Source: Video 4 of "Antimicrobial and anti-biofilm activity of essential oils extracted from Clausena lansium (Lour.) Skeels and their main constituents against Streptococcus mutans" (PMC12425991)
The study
The authors extract essential oils from the leaves, seeds and peels of the plant Clausena lansium, measure their main constituents, and test what the oils do to growth, biofilm formation and virulence gene expression in Streptococcus mutans, a bacterium linked to dental caries.

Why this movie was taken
It is one of a set of live recordings of wells with no bacteria, untreated bacteria, or bacteria given one of the three oils at one of three concentrations. Here S. mutans UA159 in BHI broth is treated with leaf oil (EOL) at 0.12 mg/mL, the middle of its three doses (0.06, 0.12, 0.25). A single well of a 96-well plate is seen at 4x in greyscale on an automated live cell imager; no fluorescent marker is described. Incubation was at 37°C with 5% CO2. The methods give one image every 30 min for 48 h, but the file has 72 frames, so the exact time per frame is unsure; no clock is visible in the frames shown. Scale bar appears to read 2000 µm.

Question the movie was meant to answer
Does the appearance of the well bottom change over time with this dose of leaf oil, and if so when, where and how?

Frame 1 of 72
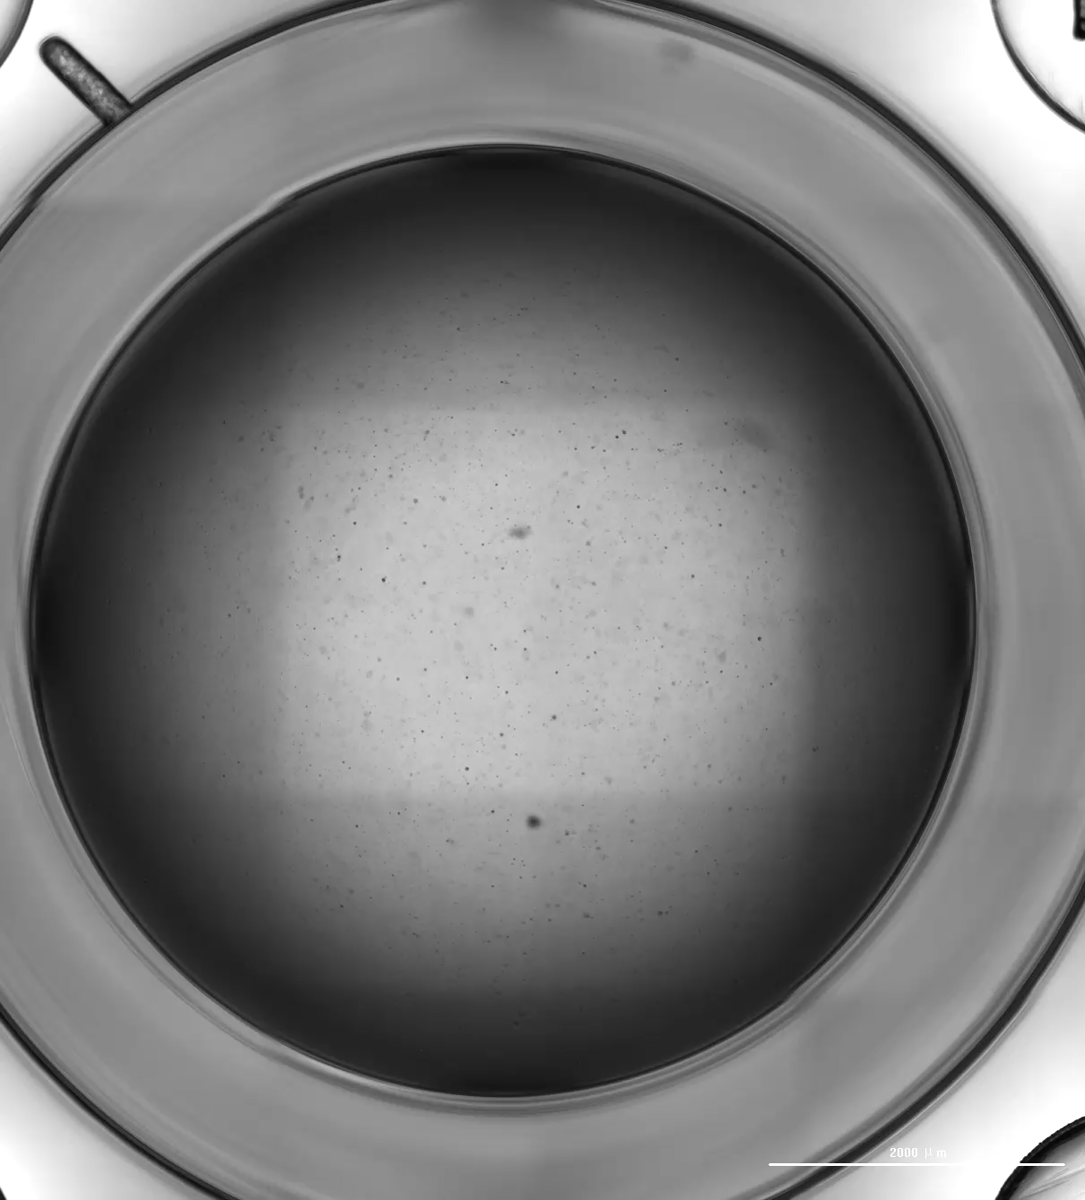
The culture is a population of *Streptococcus mutans* UA159 at the start of its recording, suspended in rich BHI broth with leaf oil at the middle dose. These non-motile cocci divide in chains, ferment sugars to lactic acid, and settle and attach through surface adhesins. Where sucrose is available, their glucosyltransferases build sticky glucans that bind cells into a biofilm; no added sucrose is mentioned here, so any film may depend more on adhesins, extracellular DNA and sedimentation. Plant oils, often rich in terpenes, are known to disturb bacterial membranes, so this dose could kill cells, slow division, or leave growth intact while weakening attachment. The experiment asks which outcome reaches the well bottom.

At present the population has formed no visible film or connected microcolonies: the floor transmits light well between sparse, scattered specks. A coccus is under 1 µm across and cannot be resolved at 4x, whereas these specks span roughly tens of micrometres, so they are probably clumps, oil droplets or debris. Several are blurred, suggesting that they lie at other depths. Free cells may be plentiful yet invisible. The darker periphery is already present before any growth could be seen and probably reflects meniscus shading, so it cannot be read as biofilm.

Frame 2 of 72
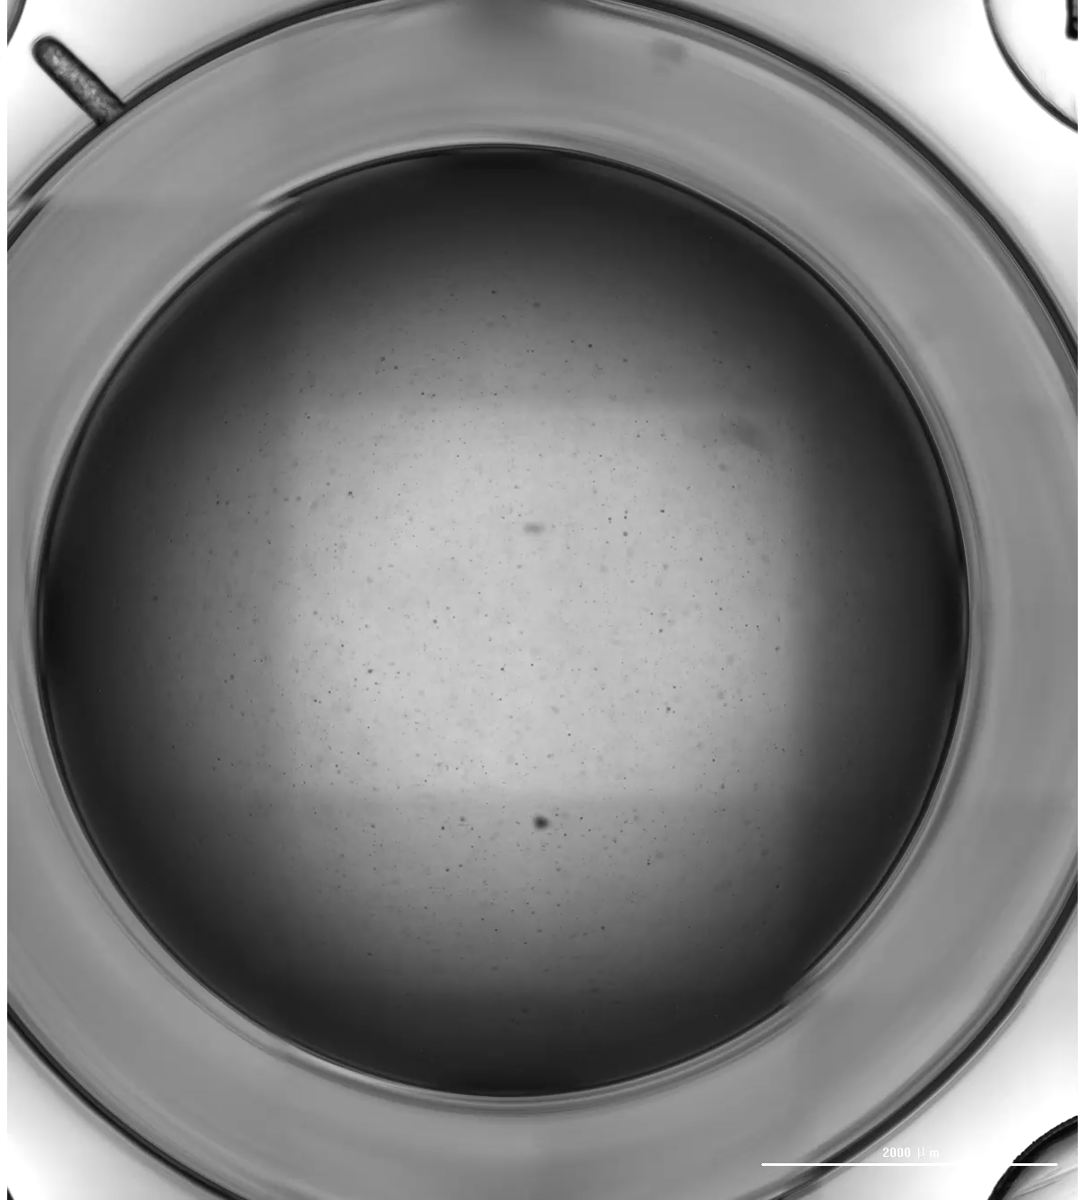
The culture has not yet built anything visible on the well floor. The central floor still transmits light about as well as before, and no film, microcolonies or broad turbidity have appeared. If a frame is about 30–40 min, this is compatible with lag phase, when inoculated *S. mutans* cells adjust to fresh broth before dividing quickly. Early divisions would also be invisible at 4x, so the lack of change says nothing yet about inhibition by the oil.

What did change is the pattern of small specks: most cannot be matched to their earlier positions, whereas the large dark body below the centre stays essentially in place once the image's tile misalignment is allowed for. Most specks are therefore probably loose, carried by convection or plate movement while they settle, rather than anchored by adhesins. Because the cocci are non-motile, this is not swimming. Oil droplets, loose clumps and debris remain equally possible.

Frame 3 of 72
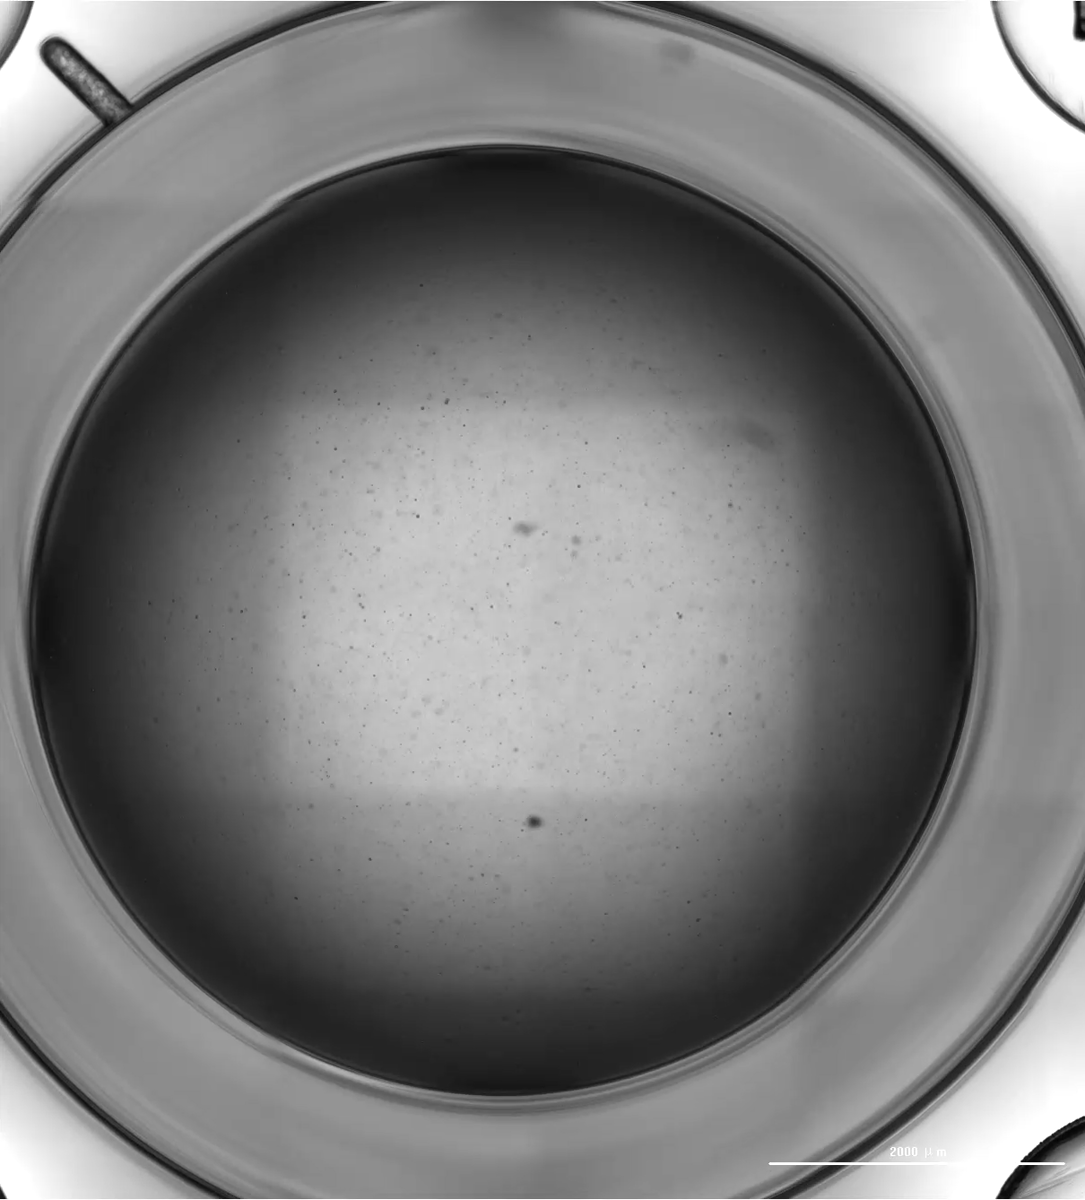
The population still has no visible foothold on the well floor: no film, microcolony or general clouding has appeared, and the centre transmits light about as well as before. This still fits lag phase or early divisions too few to scatter much light, so it cannot yet separate a normal slow start from inhibition by the leaf oil.

The small specks have rearranged again, with no shared direction that I can follow, while the large dark body and the faint smudge near the centre keep almost the same places within the well. Most specks therefore remain unanchored across a second interval. Dense bacterial clumps of roughly ten micrometres would be expected to sink through a few millimetres of broth in well under an hour. Continued movement thus suggests either near-buoyant material, such as dispersed oil, or loosely resting clumps stirred by convection or plate handling. Individual cocci could already be attaching between them, unresolved.

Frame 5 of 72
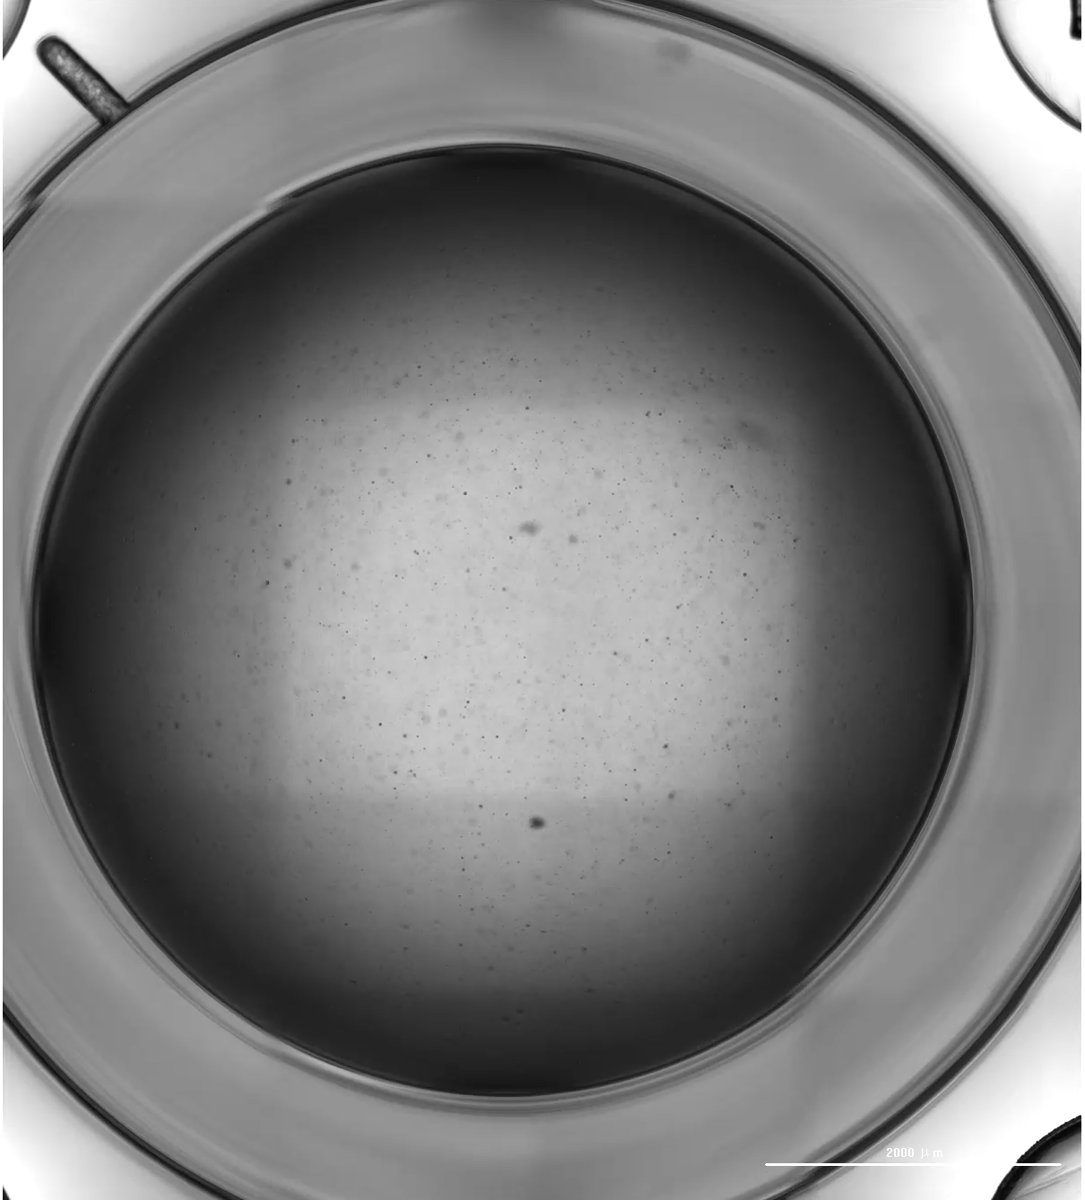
The population still gives no visible sign of growth or attachment on the well floor. The centre transmits light as before, and no film, microcolony or spreading haze has appeared. At 30-40 min per frame, roughly 2-3 h have passed. The untreated well filmed in the same series already transmits somewhat less light by the same frame, so this culture is probably starting more slowly than untreated cells. A difference in starting density could still contribute.

The specks have again moved to new places in each frame, with no clear increase in size or number, and I cannot identify a growing subset that stays put. Stable adhesion is therefore not yet evident among them. The large dark body and the smudges keep their places, but they do not enlarge, so they are probably debris or plate marks rather than growing colonies. My earlier "near-buoyant oil" reading needs care: oil droplets this size could rise within minutes and drift at the surface instead.

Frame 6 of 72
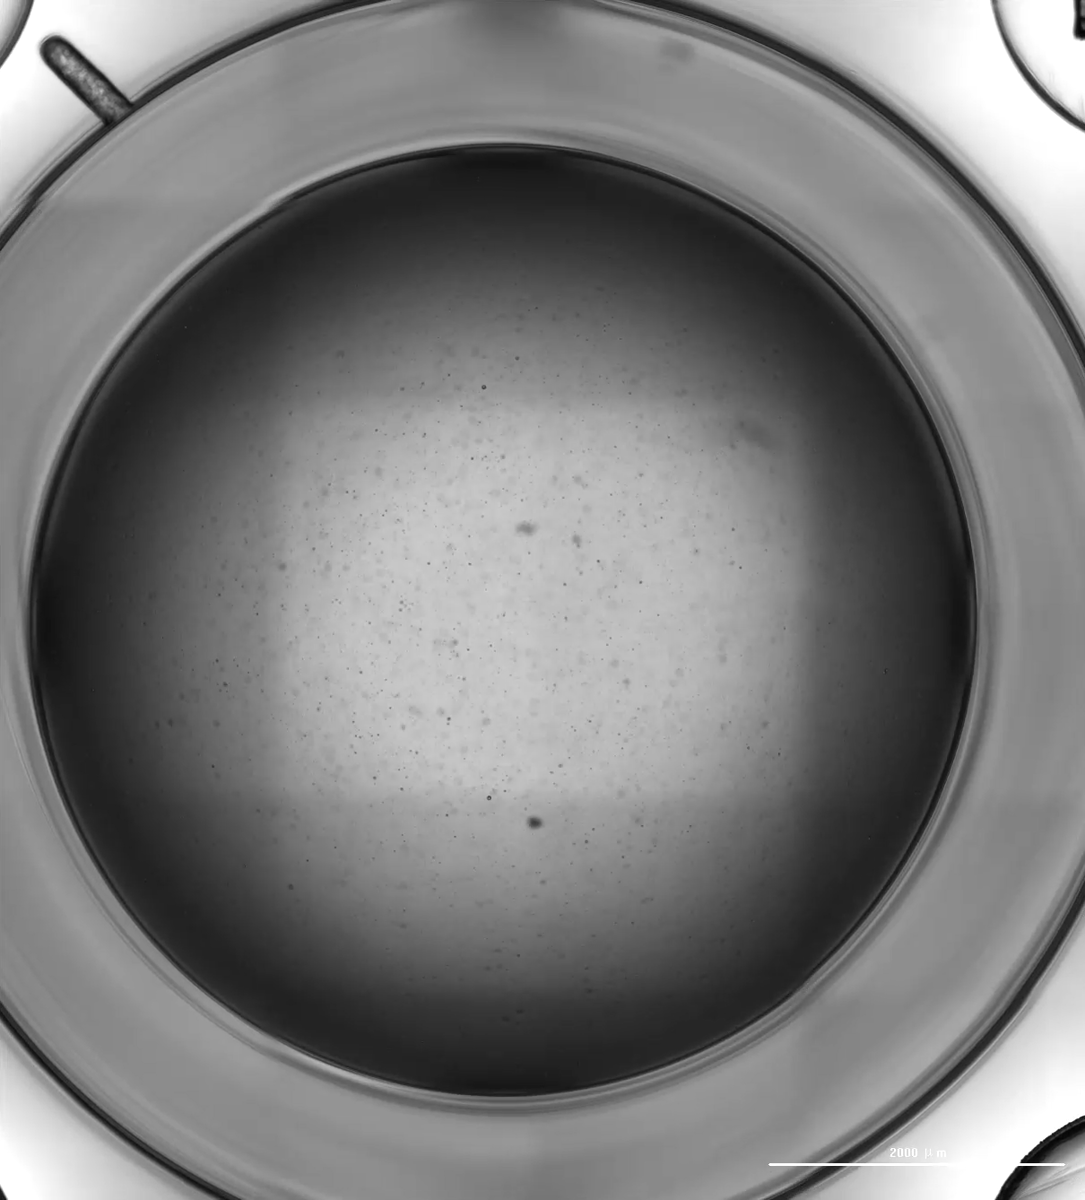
The population still shows no visible growth or attachment: the floor transmits light about as well as before, with no film, microcolony or clouding, at roughly 2.5-3.5 h. The untreated well of the same series has by this frame lost about a quarter to a third of its transmitted light to dividing cells. Slowing by the leaf oil, rather than an ordinary lag, is therefore the likelier reason for the clear floor here, although a few divisions below what turbidity can reveal remain possible.

The loose specks have been reshuffled once more. The side of the floor that held many sharp specks now holds fewer, while others appear across the centre and opposite side. This looks like transport by fluid motion, perhaps with some specks leaving focus, rather than local killing or detachment of an established film, since none had formed. Adhesins or matrix should hold anchored clumps in place between frames, and most specks do not behave that way. The persistent dark body and smudges again show no growth.

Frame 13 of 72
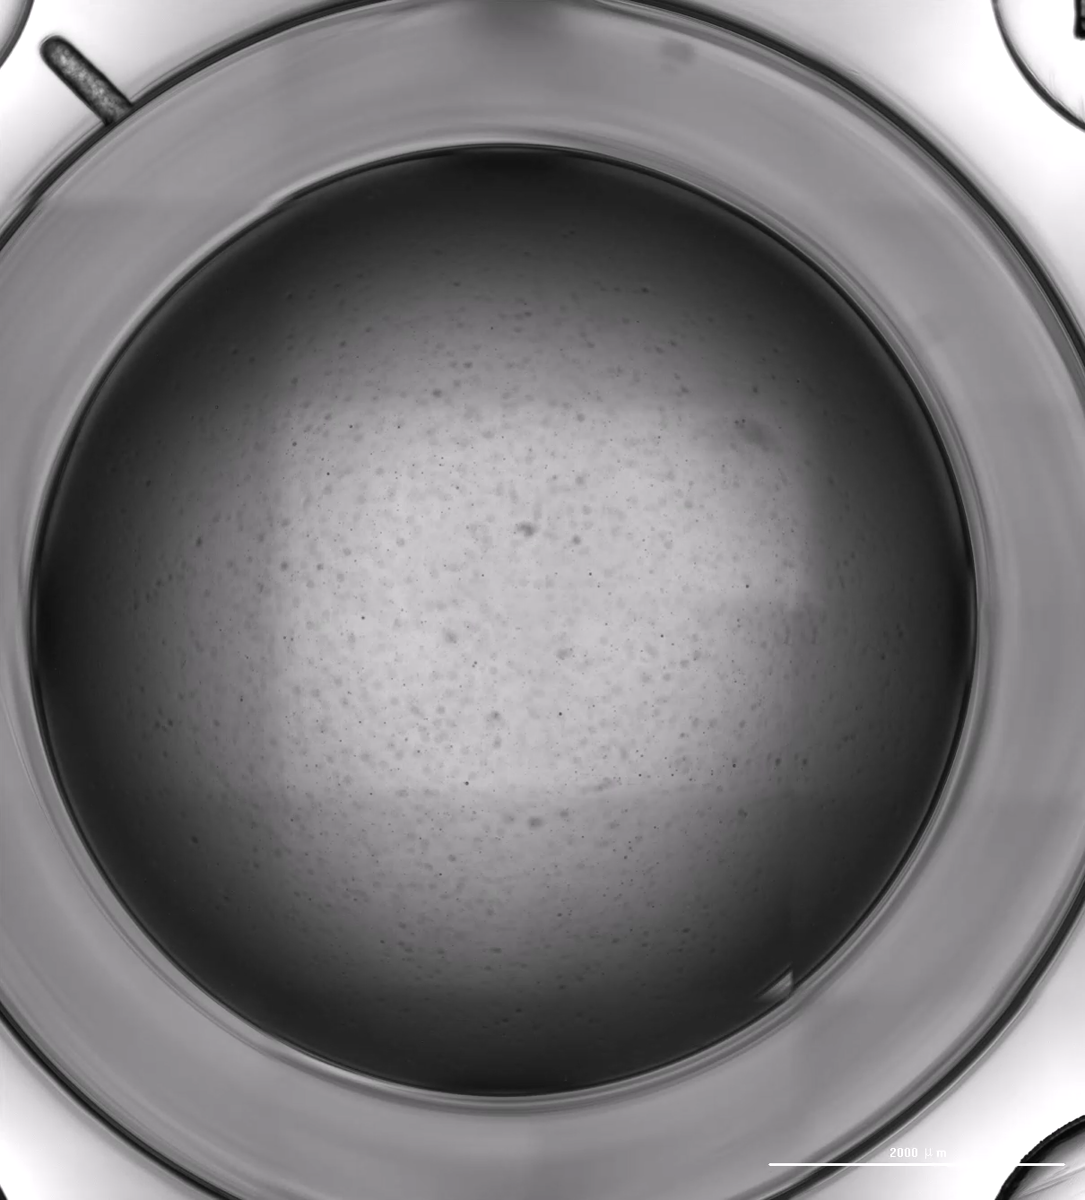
The population may now be producing its first lasting aggregates, though a confluent film has not formed. Soft, blurred specks several times wider than the sharp pinpoints multiply about fourfold through this interval and, by now, are scattered over most of the readable floor. A growing share holds its place: about half can be found again at the same spot in the next frame by the end, while the sharp specks are still rearranged. At roughly 6-8 h, chains sticking together through surface adhesins or extracellular DNA could produce such clumps. No such specks form in the series' well without bacteria, or in the well with twice this oil dose, so broth precipitate or oil settling alone is unlikely; clumps of cells with oil fit better, without showing that the cells are dividing. A focus shift explains the rise poorly, because the large dark body kept its appearance while the specks were multiplying.

The centre has not clouded, whereas the untreated well of the series is nearly opaque by this age, so dense growth is held back here. Two slightly darker stationary spots also appear near the outer floor. Only at the end does the dark body abruptly fade to a faint smudge, as tile seams also shift; this is probably displacement or an imaging change, not lysis.

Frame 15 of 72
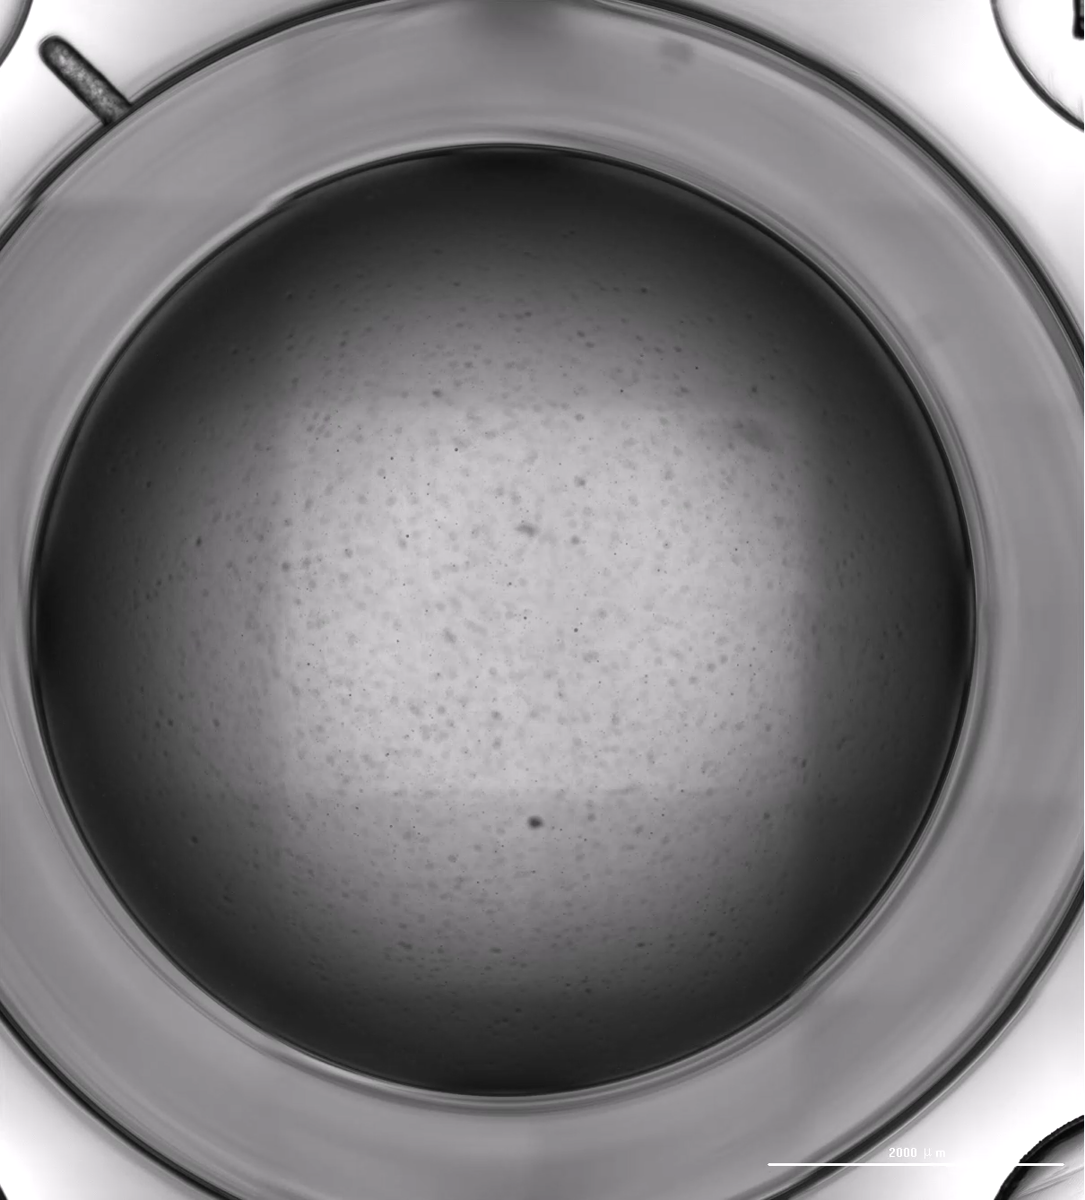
The population holds a growing part of its visible material in place, although it has not made a continuous film. Soft, blurred specks, including isolated ones toward the well margin, keep nearly the same positions through this interval and continue to darken slightly, while the sharp pinpoint specks are rearranged each time and begin to thin out.

The stationary group may be small bacterial clumps held by adhesins or extracellular DNA, perhaps built partly from the loose specks as these become fewer. Attachment to the floor is not proven, because the two groups differ in sharpness and may lie at different depths; the soft ones could be held at the broth surface. Condensation on the lid is unlikely, since wells of the series without bacteria or with twice the oil show nothing similar. The soft specks show no clear widening or fusion, and the centre has not clouded, so dense growth is not evident at roughly 7-10 h.

The dark body has returned at its old position, so its brief fading was probably a focus or tiling effect, not displacement or lysis.

